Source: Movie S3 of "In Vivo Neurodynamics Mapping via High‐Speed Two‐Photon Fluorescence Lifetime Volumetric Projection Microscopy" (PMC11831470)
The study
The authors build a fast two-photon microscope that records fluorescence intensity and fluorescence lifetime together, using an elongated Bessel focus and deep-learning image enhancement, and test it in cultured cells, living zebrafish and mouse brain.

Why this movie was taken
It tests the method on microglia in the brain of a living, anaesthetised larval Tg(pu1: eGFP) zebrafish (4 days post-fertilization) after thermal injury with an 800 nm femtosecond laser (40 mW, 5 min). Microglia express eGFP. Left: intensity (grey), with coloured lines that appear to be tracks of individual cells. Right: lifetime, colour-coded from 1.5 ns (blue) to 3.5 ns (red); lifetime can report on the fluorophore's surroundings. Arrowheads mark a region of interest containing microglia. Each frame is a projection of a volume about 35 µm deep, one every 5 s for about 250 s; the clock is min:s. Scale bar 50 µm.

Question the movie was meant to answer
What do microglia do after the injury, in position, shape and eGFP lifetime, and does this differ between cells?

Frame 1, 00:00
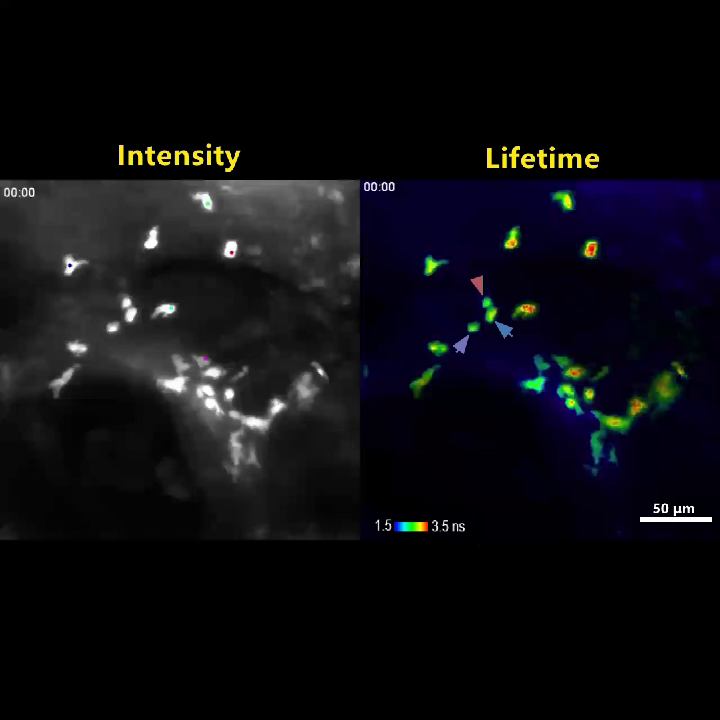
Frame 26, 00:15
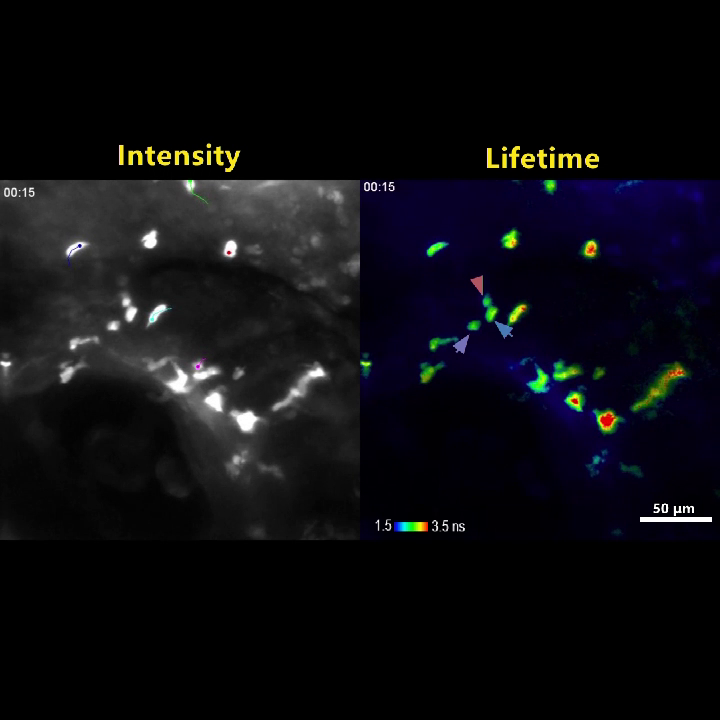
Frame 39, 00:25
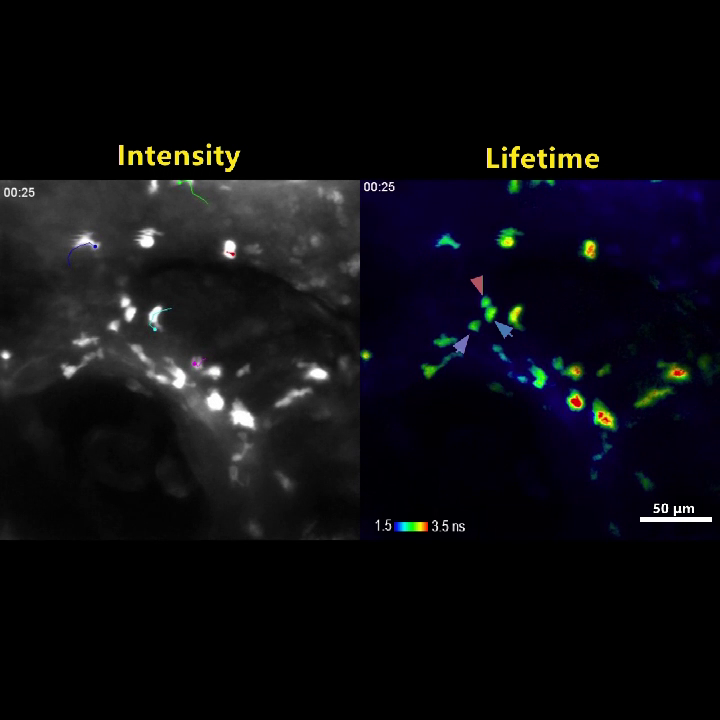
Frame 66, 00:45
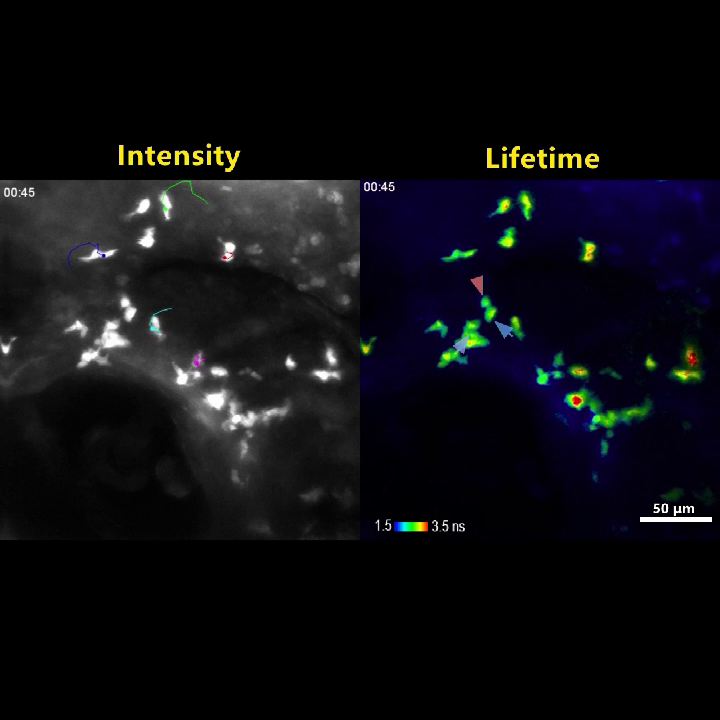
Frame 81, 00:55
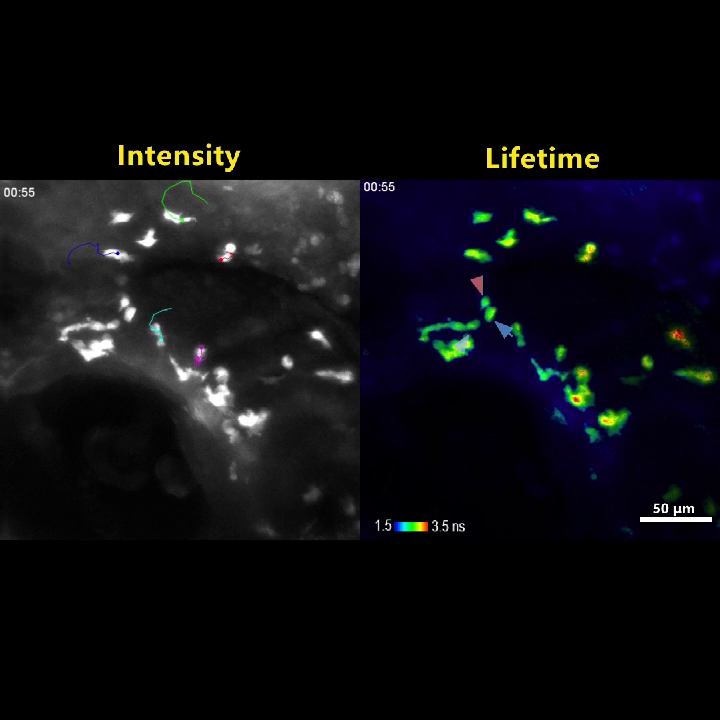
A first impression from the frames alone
Long-lifetime cores are longer than eGFP should normally give, so they may mark signal overload rather than cell state. Frames: cores of about 3.0-3.5 ns appear in the brightest bodies, come and go within 5-20 s, and appear when two cells pile up (U-turn cell and partner, about 3.4 ns at 01:20-01:35). Established knowledge: eGFP in cells usually decays in about 2.3-2.7 ns, and crowding or a higher refractive index tends to shorten that. Inference: my notes explained the flicker by short-lifetime background mixing into thin regions. That can pull a pixel down, but it cannot lift one above the true eGFP value. The cores therefore need another cause, such as peak clipping or nonlinearity in fast detection, a lifetime calibration offset, the image-enhancement step, or a real long-lived emitter such as material inside phagosomes. This matters because the cores are the most striking lifetime contrast in the movie.

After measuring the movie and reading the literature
Red lifetime cores follow background as well as brightness
The long-lifetime spots in these glowing immune cells are in the movie, but dim cells over dark tissue show them too (32 of 117) while equally dim cells over bright tissue do not (0 of 128), so background light shapes much of the contrast, and whether the strongest spots are detector overload cannot be tested from this file.

Some myeloid cells in this injured zebrafish brain show red centres, as if their eGFP decayed unusually slowly. The first reader suggested signal overload. That cannot be decided from this file: it is a colour-coded, network-enhanced movie without raw data, power series or decay curves. What can be tested is whether the centres behave as brightness alone would predict. They do not.

The centres are real in the file, in 287 of 1023 cell objects (one cell counts many times). Brightness matters: over dark tissue they appear in 89 of 137 bright objects but also in 32 of 117 dim ones. Tissue background matters as much: among dim objects the count drops from 32 of 117 to 1 of 63 and 0 of 128 as background rises. At equal unsaturated brightness, median lifetime falls from 2.77 to 2.18 ns with background. A two-component mixing curve fits, from about 1.4 ns for background to about 3.1 ns for undiluted cells. I infer that dilution by short-lived tissue light is the main source of contrast, at about 65%.

Several measurements limit this. At fixed background, display saturation still predicts a cell's longest lifetimes (partial correlation 0.60, against -0.53 for background), and bright cells over the brightest tissue keep cores in 47 of 103; dilution and overload both allow the first. Cells on the right read 0.2 ns longer at equal background ratio, and there the fall with background is not smooth. Dilution cannot explain pixels above 3.4 ns, and 1074 of 1130 of these are at or near display saturation, so overload stays open for them. Its direction is not fixed either: clipping before the mixers would lengthen lifetime, after them shorten it.

The premise also needs softening: a published EGFP value is 2.8 ns, so readings near 3 ns are a modest excess. The enhancement network or colour labelling is an equal rival: the uninjured movie, not described as enhanced, lacks cores, and the neuron movie's enhanced panel reads 0.86 ns longer in its brightest pixels, although other movies shift little or the other way.

Two details of the observation fail. Cores are often not brief: half are still there after 15 s, and one site stays above 3.4 ns for a minute. In the single pair examined, the slow partner was red before the other cell arrived, though a second rise follows their meeting.

The paper displays the cores without comment and plots only three cells, at 2.3-2.75 ns. Its pre-injury panel already looks orange-red. Nothing here shows a cell state. Raw g, s and intensity, background-subtracted, at two laser powers would settle it.

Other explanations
1. Signal overload: about 15% as main cause of >=3 ns cores; about 35% for >=3.4 ns centres. UNTESTED. FOR: 1074 of 1130 extreme pixels are at or near display saturation; partial 0.60 with saturation, and 47 of 103 bright objects over bright tissue have cores; simulated peak clipping before the mixers to 0.7-0.6 turns 2.6 into 3.0-3.4 ns for a fast response, 2.8-2.9 for a slow one. AGAINST: 33 of 308 dim objects have cores; flat residual in unsaturated pixels; clipping after the mixers would cut the larger s component and shorten lifetime (2.34 or 2.08 ns). Display saturation is not detector saturation.
2. Network or display step for the excess above about 2.8 ns: about 35% (can coexist with dilution). UNTESTED for S3, no raw version given. FOR: S3 is described as enhanced, S2 is not, and S2 lacks cores; S5 network panel reads 0.86 ns longer than input in the brightest pixels, though on different scale labels, so mislabelling is possible. AGAINST: sign inconsistent: S4 0 to +0.12, S1 bright nucleus about -0.3 to -0.4 ns.
3. Uniform positive calibration offset: about 5%. AGAINST: Rhodamine B 1.71, R6G 3.62, fluorescein 4.02 ns, stated to match standards; vessel eGFP reads 1.56-2.15 ns.
4. Real long-lived emitter or cell state: about 10%. FOR: persistence, travel with a cell, side difference. AGAINST: no co-label or spectral data.
5. Injury response: unlikely. Fig. 4A's pre-injury panel already shows orange-red cells (by eye). But the uninjured S2 fish lacks cores, which counts the other way; S2 differs in fish, age (3 v 4 dpf), scale and apparently processing.

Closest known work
PMC9781030 (opened, searched passages), nearest: frequency-domain FLIM in which pixel saturation distorts lifetime and widens error. Same: saturation as a lifetime artefact; differs: camera and dye solutions. What is left as new: only the application to this movie, i.e. counts showing that cores depend on background as well as brightness.
PMC12052397 (opened, searched passages): pile-up distorts two-photon FLIM at high count rate; photon counting, not analogue mixing.
PMC6125319 (opened, searched passages): EGFP 2.8 ns; most fluorescent proteins 2.3-3.5 ns. Weakens the premise about 3 ns, not about 3.4 ns.
PMC10770865, PMC8668934 (search entries only, not opened): neural networks for phasor FLIM.
That a mixed background pulls an apparent lifetime is established knowledge of phasors; no paper found applying it to these data.

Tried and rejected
Right-panel brightness as an unsaturated gauge: rejected, it depends on hue (>=3.4 ns pixels have median 0.84). First plot included arrowheads, giving a false cluster at 3.47 ns. Left-intensity bins below 0.4 in a check were contaminated by track lines. Nearest-centroid following of the far-side cell settled on a neighbour, which read 2.54-3.04 ns. Cells 1 and 2 read about 2.2-2.45 and 2.5-2.8 ns, near Fig. 4C's range though cell 1 is about 0.1-0.2 lower, so no gross colour-scale error. First run of the object-level test failed on syntax; rerun is a check.

